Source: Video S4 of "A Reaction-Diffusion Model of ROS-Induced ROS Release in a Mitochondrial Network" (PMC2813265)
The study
The authors build computer models of the mitochondrial network of heart muscle cells, in which neighbouring mitochondria can influence each other through diffusing superoxide, and compare them with imaging of isolated living cardiomyocytes under oxidative stress.

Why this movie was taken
It is an experimental recording, not a simulation, of the response to a very small local perturbation. An isolated cardiomyocyte (adult guinea pig according to the general methods; the caption does not name the species) is labelled with 100 nM TMRE, a dye that reports mitochondrial inner membrane potential (more signal in more polarised mitochondria). A laser flash of 1×1 pixel is applied; its position and time are not stated. Single panel, one fluorescence channel; the colour scale (black, red, yellow, white) is not explained. The printed clock runs from 0 to 438 s over 293 frames, about 1.5 s per frame, although the caption says 500 ms. No scale bar. Other imaging details: two-photon laser scanning microscope, 37°C.

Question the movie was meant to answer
Does the mitochondrial membrane potential signal change after a one-pixel laser flash, and if so, where and when?

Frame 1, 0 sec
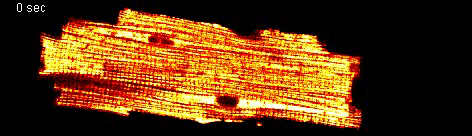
This heart muscle cell is packed with mitochondria lined up in rows between its myofibrils, where their ATP powers contraction and calcium pumping. Electron transport pumps protons out across each inner membrane, and the resulting voltage drives ATP synthase and draws the positively charged TMRE into the matrix. Electrons that leak from the chain form superoxide, normally held down by scavenging. In other work on stressed cardiomyocytes, superoxide opens inner-membrane ion channels, the voltage falls, and neighbours can follow. The one-pixel flash tests whether a tiny oxidative hit, probably to one or a few mitochondria, stays local or recruits this lattice.

At this point the network is polarised from end to end: TMRE fills the lengthwise mitochondrial rows, with a fine crosswise periodicity matching sarcomere repeats. The cell is rod-shaped, with stepped ends where it once joined its neighbours, so it is not in hypercontracture. TMRE-free ovals are probably nuclei, and the strong signal beside one fits mitochondria clustered at its poles. A dimmer lengthwise band near one end could hold less polarised mitochondria, fewer of them, or a dip out of the focal plane. No local loss marks the flash, and one frame cannot show whether it has been delivered.

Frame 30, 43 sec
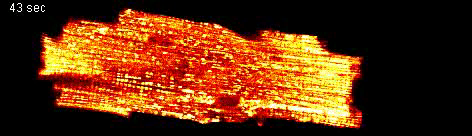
The network answers a tiny local hit in two stages: a small patch loses potential slowly, then the whole middle fails within one frame. At 31 s a drawn line, present only in that frame, points into the cell's centre between the two nuclei and probably marks the flash. TMRE starts to fall beside its tip in the same frame. By 42 s this patch, about 8% of the cell's length, has lost roughly a quarter to a third of its signal and its margins are creeping outward, while the rest stays polarised. Bleaching by one brief flash would not keep deepening for 11 s, so these mitochondria are probably losing voltage.

Between 42 and 43 s the loss bursts out of the centre across about half the cell's length, with both ends still polarised. The far end even gains a little TMRE, perhaps recaptured dye, and the nucleus nearer the middle brightens as its neighbours empty, which argues against simple bleaching. In other work, larger flashes to guinea-pig cardiomyocytes were followed by cell-wide depolarisation after about 23 s, or 11 s in diabetic animals (PMC7077512).

That delay followed by abrupt spread suits superoxide-induced superoxide release opening inner-membrane channels once enough mitochondria near threshold, though superoxide is not measured and permeability transition is an alternative. Bright single mitochondria persist among dim ones, so thresholds probably differ. Cell length is kept.

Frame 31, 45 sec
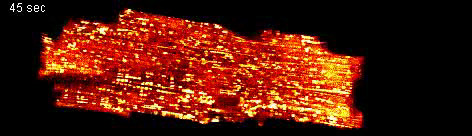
The depolarisation now reaches both cell ends, so most of the network has lost its potential within about 3 s of the last view in which only the small central patch was dim. The end beside the dim lengthwise band drops from nearly uniform TMRE to scattered survivors between 43 and 45 s, while the opposite end fades more slowly and keeps its strongest signal near its tip. This order, centre first and ends last, supports outward spread from the patch marked at 31 s. In other work on guinea-pig cardiomyocytes, flash-triggered waves travel at roughly 10 µm per second and cross the cell in seconds (PMC7077512); this one looks at least that abrupt, though there is no scale bar.

The surviving mitochondria stand out more sharply because TMRE between them also falls, probably as released dye dilutes and leaves through the sarcolemma. Several, including the ladder-like rows near the dim band, are the same ones bright at 43 s, so they are holding out rather than flickering. Being next to depolarised neighbours is evidently not enough: these mitochondria are probably electrically separate, with better scavenging or less sensitive channels.

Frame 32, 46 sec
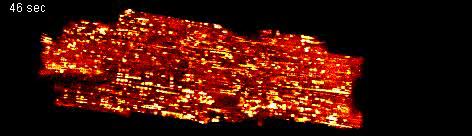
The last large polarised areas, at the two cell ends, now give up their potential, leaving a depolarised network with scattered holdouts. The end opposite the dim band loses the broad TMRE signal it still had near its tip, and the diffuse signal beside the dim band drops within this single frame, leaving a fading strip along its edge. The ends finishing last favours spread from the interior, though a higher threshold there would look similar.

TMRE also falls between survivors in regions that had already depolarised, including around the nucleus. These matrices are probably still emptying while released dye leaves the cytosol.

The holdouts barely change: the ladder-like rows and short runs keep their positions and signal as neighbours darken. Their sharp, stable borders argue for separate inner membranes rather than one continuous cable, and suggest that any superoxide reaching them is below their threshold. Cell length is unchanged.

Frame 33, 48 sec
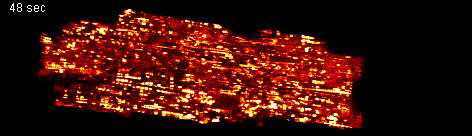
The front has run its course, and the network is now mainly emptying: TMRE between the holdouts falls again, most at the end opposite the dim band, where the diffuse signal dims evenly with no moving edge. That fits late-depolarising matrices losing their remaining dye while the cytosol clears through the sarcolemma. TMRE lags voltage, so residual potential there cannot be excluded. At the other end, the fading strip beside the dim band breaks into separate bright mitochondria, so its last broadly polarised stretch is also nearly gone.

Almost no holdouts convert. A long, thin row reaching the cell end and a short, block-like run near it keep their signal, while a stretch continuing the block's row is left with only a weak trace. A sharp boundary within one row supports electrically separate neighbours. With little new recruitment, the regenerative phase has probably stalled at mitochondria above threshold. Cell length still holds, so contracture has not begun.

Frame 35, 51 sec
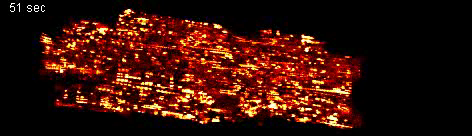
The depolarised network keeps emptying, with no new wave of voltage loss. TMRE between the holdouts falls stepwise through 49 and 51 s, most clearly at the end opposite the dim band, where the late-depolarising region darkens evenly, with no advancing edge. That fits released dye leaving the cytosol across the sarcolemma, with the last matrices still unloading; bleaching alone would also dim the holdouts.

The holdouts instead keep their places and signal. The long row reaching the cell end stays strong, showing that these inner membranes hold their voltage seconds after their neighbours failed. They may recapture some freed dye, but any gain is within frame-to-frame flicker. The weak trace continuing the block-like run stands out more as its surroundings clear, so it may be partly polarised or unloading slowly.

Cell length holds, so any ATP drain from reversed ATP synthase has not yet produced rigor.

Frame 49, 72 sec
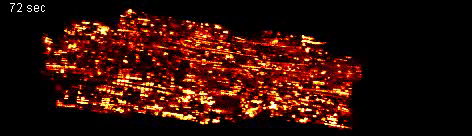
The network has settled into a depolarised plateau: for about 20 s it neither recovers nor recruits many of its holdouts. TMRE between the surviving mitochondria keeps falling, but much more slowly than during the collapse, so most freed dye has probably already left and a small residue is still crossing the sarcolemma.

The ladder-like rows and scattered survivors persist, so the boundary between failed and polarised neighbours is stable. The long row reaching the cell end looks weaker at 72 s, but it also weakened around 58–61 s and recovered by 64 s as other rows changed in step. Slight cell or focal movement explains this better than individual mitochondria flickering.

Without repolarisation, the inner-membrane leak probably remains open. In other work, guinea-pig networks can repolarise and oscillate once superoxide is scavenged, so this could be the low phase of a cycle or a lasting collapse. The cell shows no clear shortening, so ATP has not evidently fallen to rigor levels.

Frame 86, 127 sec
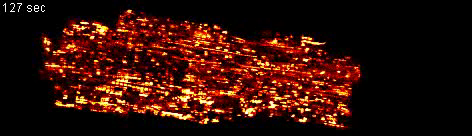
The network stays in its depolarised plateau for another 55 s: the same holdouts keep their TMRE beside failed neighbours, and the large dim areas do not refill. A stalemate lasting over a minute suggests the inner-membrane leak remains open in most mitochondria, while superoxide reaching the survivors stays below their threshold or is scavenged. TMRE between the rows changes little, so dye loss is nearly complete.

The pattern distorts at 90 s and is restored by 99 s, so the cell probably moved briefly, perhaps with a small twitch. Between 118 and 127 s, thin lengthwise rows in the interior become clearer and a blurred spot near the dim band sharpens. A slight focal or cell shift explains both; a few mitochondria regaining potential is possible, but this is not yet network recovery.

The cell still keeps its length, so enough ATP probably remains to prevent rigor, although the energy source is not shown.

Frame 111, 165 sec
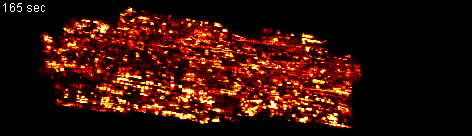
The network stays on its depolarised plateau for another 38 s, now about two minutes after the collapse. Large dim areas do not refill with TMRE and no second front crosses the survivors, so neither recovery nor renewed regenerative release has started. The inner-membrane leak probably persists in failed mitochondria, while the holdouts remain below threshold.

Most holdouts keep their places and signal, including the clustered mitochondria at the stepped corner. The long row reaching the cell end is the exception: it is weaker and more ragged through most of this interval, with its brightest part reduced to a cluster near the tip. At 165 s it regains a little strength rather than fading. Rows elsewhere change shape in step with it, and the overall pattern shifts back and forth within seconds, so slight cell movement or a focal shift is the likelier cause. A partial loss of potential in that row cannot be excluded yet.

Cell length is still maintained, so rigor contracture has not developed despite prolonged depolarisation; surviving mitochondria or glycolysis may be supplying enough ATP.

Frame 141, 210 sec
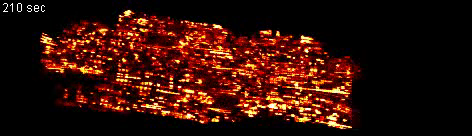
The network stays on its depolarised plateau, nearly three minutes after the collapse, and neither repolarises nor sends out a second front. The failed regions stay dim through 210 s, so their inner-membrane leak probably persists while many holdouts keep pumping enough protons to retain TMRE.

The long row reaching the cell end is thin and strong again by 187 s, so its weakness over the preceding minute reflects movement or focus rather than lasting potential loss. By 210 s, mitochondria along one side of the dim band sharpen and brighten while those across it blur and fade, and the stepped-corner cluster weakens. Such opposite, abrupt changes fit the cell tilting or shifting through the focal plane, perhaps with slight mechanical activity. They also strengthen the view that the dim band is partly a dip in the cell. Local gain or loss of potential cannot be excluded.

The cell has not visibly shortened, so its remaining ATP supply probably still prevents rigor.

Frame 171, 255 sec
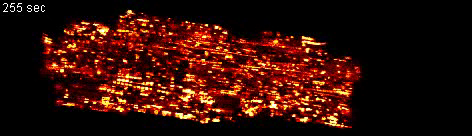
The network mostly stays on its depolarised plateau, but a small group of holdouts probably fails late. Beside the dim band, a compact block of mitochondria is sharp at 217 s; by 225 s only a faint haze remains there, and it does not return. A column of survivors next to it and rows farther inward keep their TMRE, so a focal shift explains this poorly. More likely these inner membranes opened together and released their dye, perhaps after mounting superoxide exceeded their scavenging. The failure stays local, so the remaining neighbours are still below threshold or weakly coupled.

Across the dim band, the bordering strip also weakens and blurs from 217 s. Some mitochondria there may be losing potential, but movement could contribute.

At 255 s the long row at the far end weakens abruptly while interior rows change together, as in earlier reversible shifts, so this is not yet evidence of depolarisation. There is no broad repolarisation or rigor shortening.

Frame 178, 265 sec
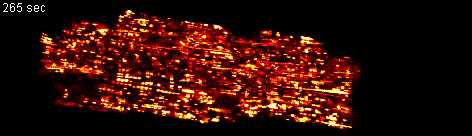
The network stays on its depolarised plateau, with no second front and no broad repolarisation. Most of what changes here fits the cell shifting or tilting through the focal plane. The long row reaching the far end regains its strong TMRE signal between 258 and 262 s, so its weakening at 255 s was not lasting potential loss.

The strip bordering the dim band sharpens and brightens, abruptly at 265 s, while mitochondria across the band blur and fade. This reverses the opposite changes seen by 210 s, so the strip's weakening from 217 s, which I suggested might be depolarisation, was more likely movement; a small regain of potential is less likely. The edge row nearest the cell end fades earlier, by 261 s, so late local failure there remains possible.

The compact block lost by 225 s does not return, although its surroundings now blur too. The ladder-like rows hold their potential, and no rigor shortening appears.

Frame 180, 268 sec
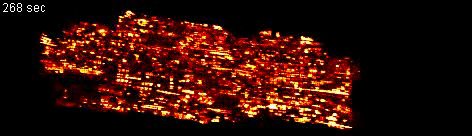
The network stays on its depolarised plateau over these 3 s: no front starts, the dim regions do not refill, and the main holdouts keep their potential. The ladder-like rows, the stepped-corner cluster and the long row reaching the far end all retain strong TMRE. Small changes in their outlines reverse or shift along whole rows, which fits slight cell movement.

The strip bordering the dim band remains sharp after its abrupt brightening at 265 s, so that was not a single-frame flicker. Across the band, the short column of survivors beside the lost block weakens in steps through 267 and 268 s. These mitochondria could be depolarising late, as the block probably did. However, the surrounding area was already blurring while the strip sharpened, so continued tilting out of focus is at least as likely; lasting absence once the area refocuses would favour true loss. The cell keeps its length, with no sign of rigor.

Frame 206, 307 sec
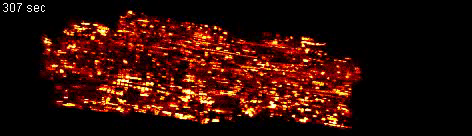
The network stays on its depolarised plateau, more than four minutes after the collapse, while the cell rocks between two focal positions. At 282, 294 and 307 s, the strip bordering the dim band and the long row at the far end weaken together, while mitochondria across the band sharpen; at 288 s, and partly at 301 s, this reverses. A metabolic oscillation would not readily swap distant groups in step, so repeated tilting, perhaps from weak mechanical activity, is more likely.

That corrects my suggestion of late failure: the edge row nearest the cell end is strong again at 307 s, and the short column across the band also returns, so both kept their potential. The compact block lost by 225 s leaves only faint haze as these neighbours refocus, which strengthens the case for genuine local depolarisation.

The ladder-like rows hold. The large dim regions do not refill and the cell keeps its length, so neither broad recovery nor rigor has begun.

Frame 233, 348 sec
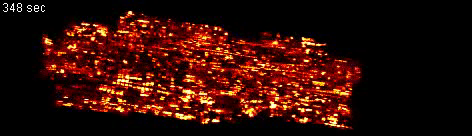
The network stays on its depolarised plateau, five minutes after the collapse: no second front crosses the holdouts and the large dim regions do not refill. Persistent leak in the failed inner membranes, balanced against survivors below threshold, still explains this best; continued TMRE retention shows that the survivors' respiration, or reversed ATP synthase, still supports a voltage.

Most changes again look mechanical or focal. The long row at the far end is strongest around 334–342 s and weaker again at 348 s, while short runs bordering the dim band fade and return, so neither is a lasting loss.

One small mitochondrion near the edge, below the dim band, may be failing late: it is visible at 327 s, faint by 334 s and absent by 342–348 s, while its close neighbour stays bright. Tilting cannot be excluded, since the nearby edge row also weakens. The compact block lost by 225 s has not recovered.

The cell keeps its length, so rigor has still not developed.

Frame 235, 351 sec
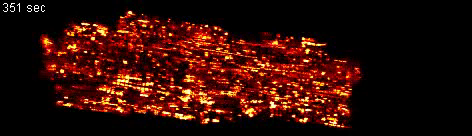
The network stays on its depolarised plateau over these 3 s: no front starts, the dim regions do not refill, and the ladder-like rows and stepped-corner cluster keep their TMRE. The survivors there still sustain a voltage beside neighbours that failed five minutes ago.

One group may be starting to fail. The cluster of mitochondria at the cell tip beside the dim band is compact, bright and sharply divided at 349 s; by 351 s its separate members merge into a spreading haze and its peak signal drops. TMRE leaving opened matrices for the surrounding cytosol would look like this, and the failure would be local, because a compact bright mitochondrion just above the dim band keeps its signal. Movement is the alternative, and it clearly contributes nearby: the strip bordering the band softens a little, thin lengthwise rows in the interior become clearer and the long row at the far end weakens. Lasting absence of the tip cluster once this area refocuses would decide for true depolarisation.

Cell length holds, with no sign of rigor.

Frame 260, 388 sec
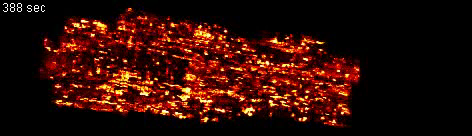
The network stays on its depolarised plateau, but two more groups of holdouts probably fail at the end beside the dim band. The tip cluster that turned hazy at 351 s keeps falling, is mostly gone by 357–361 s and stays gone at 375–380 s, when nearby rows regain much of their earlier pattern. Tilting explains that poorly, so these inner membranes probably opened and released their TMRE.

The compact mitochondrion just above the dim band follows. It is still strong at 357 s, blurs into a dim patch by 358 s and is lost by 361–363 s, and it does not return. Superoxide may have outrun scavenging in both. The two failures lie at the same end and come seconds apart, so one may have helped the other, but a shared local stress would look the same. Other survivors hold, so the loss does not regenerate through the lattice.

At 363 and 388 s, mitochondria across the dim band sharpen while distant rows blur, as in earlier rocking. The ladder-like rows and stepped-corner cluster keep their potential. The large dim regions do not refill, and the cell shows no rigor shortening.

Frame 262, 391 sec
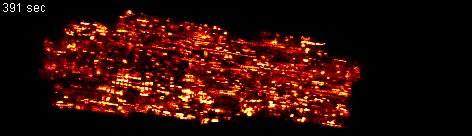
The network stays on its depolarised plateau over these 3 s, with no front, no refilling of the large dim regions and no clear new failure. What changes is the part of the cell in focus. One long edge moves slightly inward, more than the opposite edge, mostly between 388 and 390 s, which fits the cell rolling or tilting, perhaps through weak mechanical activity.

As it moves, the ladder-like rows resolve from a merged patch into separate mitochondria, the stepped-corner cluster separates into short rows, and the long row at the far end sharpens. Thin lengthwise rows in the interior also become clearer. These mitochondria already held TMRE, so this is not repolarisation. A few interior spots fade at the same time, too briefly and too much in step with the movement to count as lost potential.

The survivors still hold their voltage beside failed neighbours, and cell length shows no rigor.

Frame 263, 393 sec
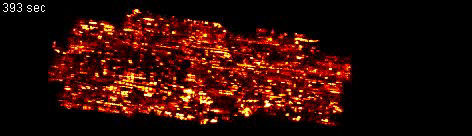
The cell shortens for the first time in this movie: between 391 and 393 s both ends draw inward by similar amounts, reducing its length by roughly 5%. Mitochondria near the middle barely move, while those farther out, including the ladder-like rows and the clusters near both ends, shift progressively more toward the centre. That graded displacement fits sarcomeres shortening along the whole cell, rather than the rolling or tilting seen before.

A calcium-triggered contraction could produce this within one frame interval. Early rigor, with falling ATP leaving cross-bridges locked, is the alternative. Calcium and ATP are not measured; quick relengthening would favour a contraction, sustained or increasing shortening rigor.

The network does not depolarise or recover with it: most holdouts keep strong TMRE, and the large failed regions do not refill. Brightening at the tip and exchanged spots nearby probably reflect different mitochondria entering focus as the cell shortens and thickens.

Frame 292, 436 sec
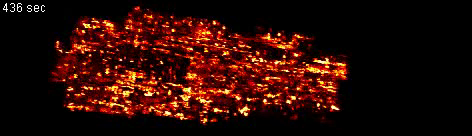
The cell does not relengthen. It stays short through 415 s, then both ends draw in by roughly another 3% within one frame, by 417 s, and stay there, so total shortening since 391 s approaches 8%. A normal twitch would have relaxed within about a second, so two abrupt steps that are each held favour a developing contracture, probably because ATP near the myofibrils is falling and cross-bridges fail to detach. Persistently raised calcium would look similar, and the jumps could partly come from cell ends slipping on the glass as tension builds. The cell is still rod-shaped, so this is far from full rigor or hypercontracture.

After the second step, lengthwise rows at one cell tip turn from diffuse to sharp and bright while a cluster on the nearby long edge fades. Such opposite changes fit different mitochondria entering focus better than regained potential. The interior dim patch darkens further by 436 s as survivors within it fade; late local depolarisation is possible, but the cell shifts sideways then too.

Many holdouts keep their TMRE, and neither a second front nor network-wide repolarisation appears about 390 s after the collapse.

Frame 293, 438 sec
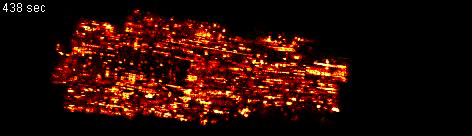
The network ends the recording still on its depolarised plateau: over this last 1.5 s the large interior dim patch does not refill with TMRE, no front crosses the holdouts and none is clearly lost. One long edge moves slightly inward while both ends stay put. Near the far end, lengthwise rows look thinner and more continuous, but the same bright runs and clusters remain beside them. That fits a small roll or focal shift, not regained potential.

The cell stays shortened, consistent with a developing contracture, though ATP and calcium remain unmeasured. The survivors' inner membranes still hold voltage about 390 s after most neighbours failed, so the collapse spread through most of the lattice but never became complete, and it did not reverse or visibly oscillate in this recording. The flash probably triggered it: loss began beside the point marked at 31 s, stayed local for about 11 s and then spread from the centre to both ends. One cell without an unflashed control cannot exclude a coincidence or sensitising by repeated imaging.

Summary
Respiration in this cardiomyocyte charges the inner membranes of a dense mitochondrial lattice, and that voltage holds TMRE in the matrix. Nearly the whole network was polarised until 42 s. At 31 s a drawn line pointed to the cell centre, probably marking the flash, and TMRE began to fall in a small patch beside its tip. The patch deepened and crept outward for about 11 s. Between 42 and 43 s the loss burst across the middle; both ends followed by about 45–48 s, and freed dye then cleared. The delay and outward spread fit superoxide-induced superoxide release opening inner-membrane channels, but superoxide was not measured and permeability transition remains possible.

The collapse was incomplete. Single mitochondria and short rows stayed polarised beside failed neighbours to 438 s, probably through better scavenging or higher thresholds. There was no network-wide recovery or oscillation. A few holdouts probably failed late, at 217–225 s and 351–363 s, without starting a second wave, while many other changes reflected cell movement or focus. The cell kept its length until 391 s, then shortened in two abrupt, held steps (391–393 and 415–417 s) by nearly 8%, suggesting early contracture.

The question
Yes, the membrane potential signal changes, first locally and then throughout the cell. A line drawn only in the 31 s frame ends near the cell centre, between the nuclei. Signal there is unchanged at 30 s, starts to fall at 31 s, and by 42 s is down by roughly a quarter to a third in a patch about 8% of the cell's length, while areas elsewhere hold steady. About 12 s after the mark, at 43 s, roughly half the cell's length is losing signal; the ends follow at 45–48 s, leaving scattered holdouts at 51 s. The frames at 255, 351 and 438 s show that the loss persists.

The match in place and time makes the flash the likely trigger. The caption does not explain the line, there is one cell and no unflashed control, and stress from repeated imaging may have brought the network close to threshold. With one frame every 1.5 s and no scale bar, the wave's speed cannot be measured well.

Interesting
1. A tiny patch fails for about 11 s before the cell collapses. Superoxide or another signal may have to recruit enough nearby mitochondria before release becomes regenerative. In guinea-pig cells given a larger flash, the delay was about 23 s in controls and 11 s in diabetic animals (PMC7077512). The delay is clear, its cause is not. Test: vary flash energy and scavenger level, and image superoxide with potential at higher speed.

2. Polarised mitochondria persist beside failed ones for over six minutes, and a compact block, a tip cluster and one mitochondrion later fail without starting a wave. Survivors may differ in scavenging or channel threshold, and may be too sparse or resistant to relay a failure. The mosaic is certain; late losses are moderately so, since focus shifts confuse single planes. Test: fast z-stacks of matrix glutathione redox state or superoxide with a potential-insensitive mitochondrial marker, with scavengers or channel blockers added after collapse.

3. Shortening begins nearly six minutes after depolarisation, in two abrupt steps, without relaxing. ATP reserves or glycolysis may delay rigor. The shortening is clear, but ATP loss is a guess and raised calcium is an alternative. Test: image ATP and calcium during collapse, with glycolysis or reversed ATP synthase inhibited.

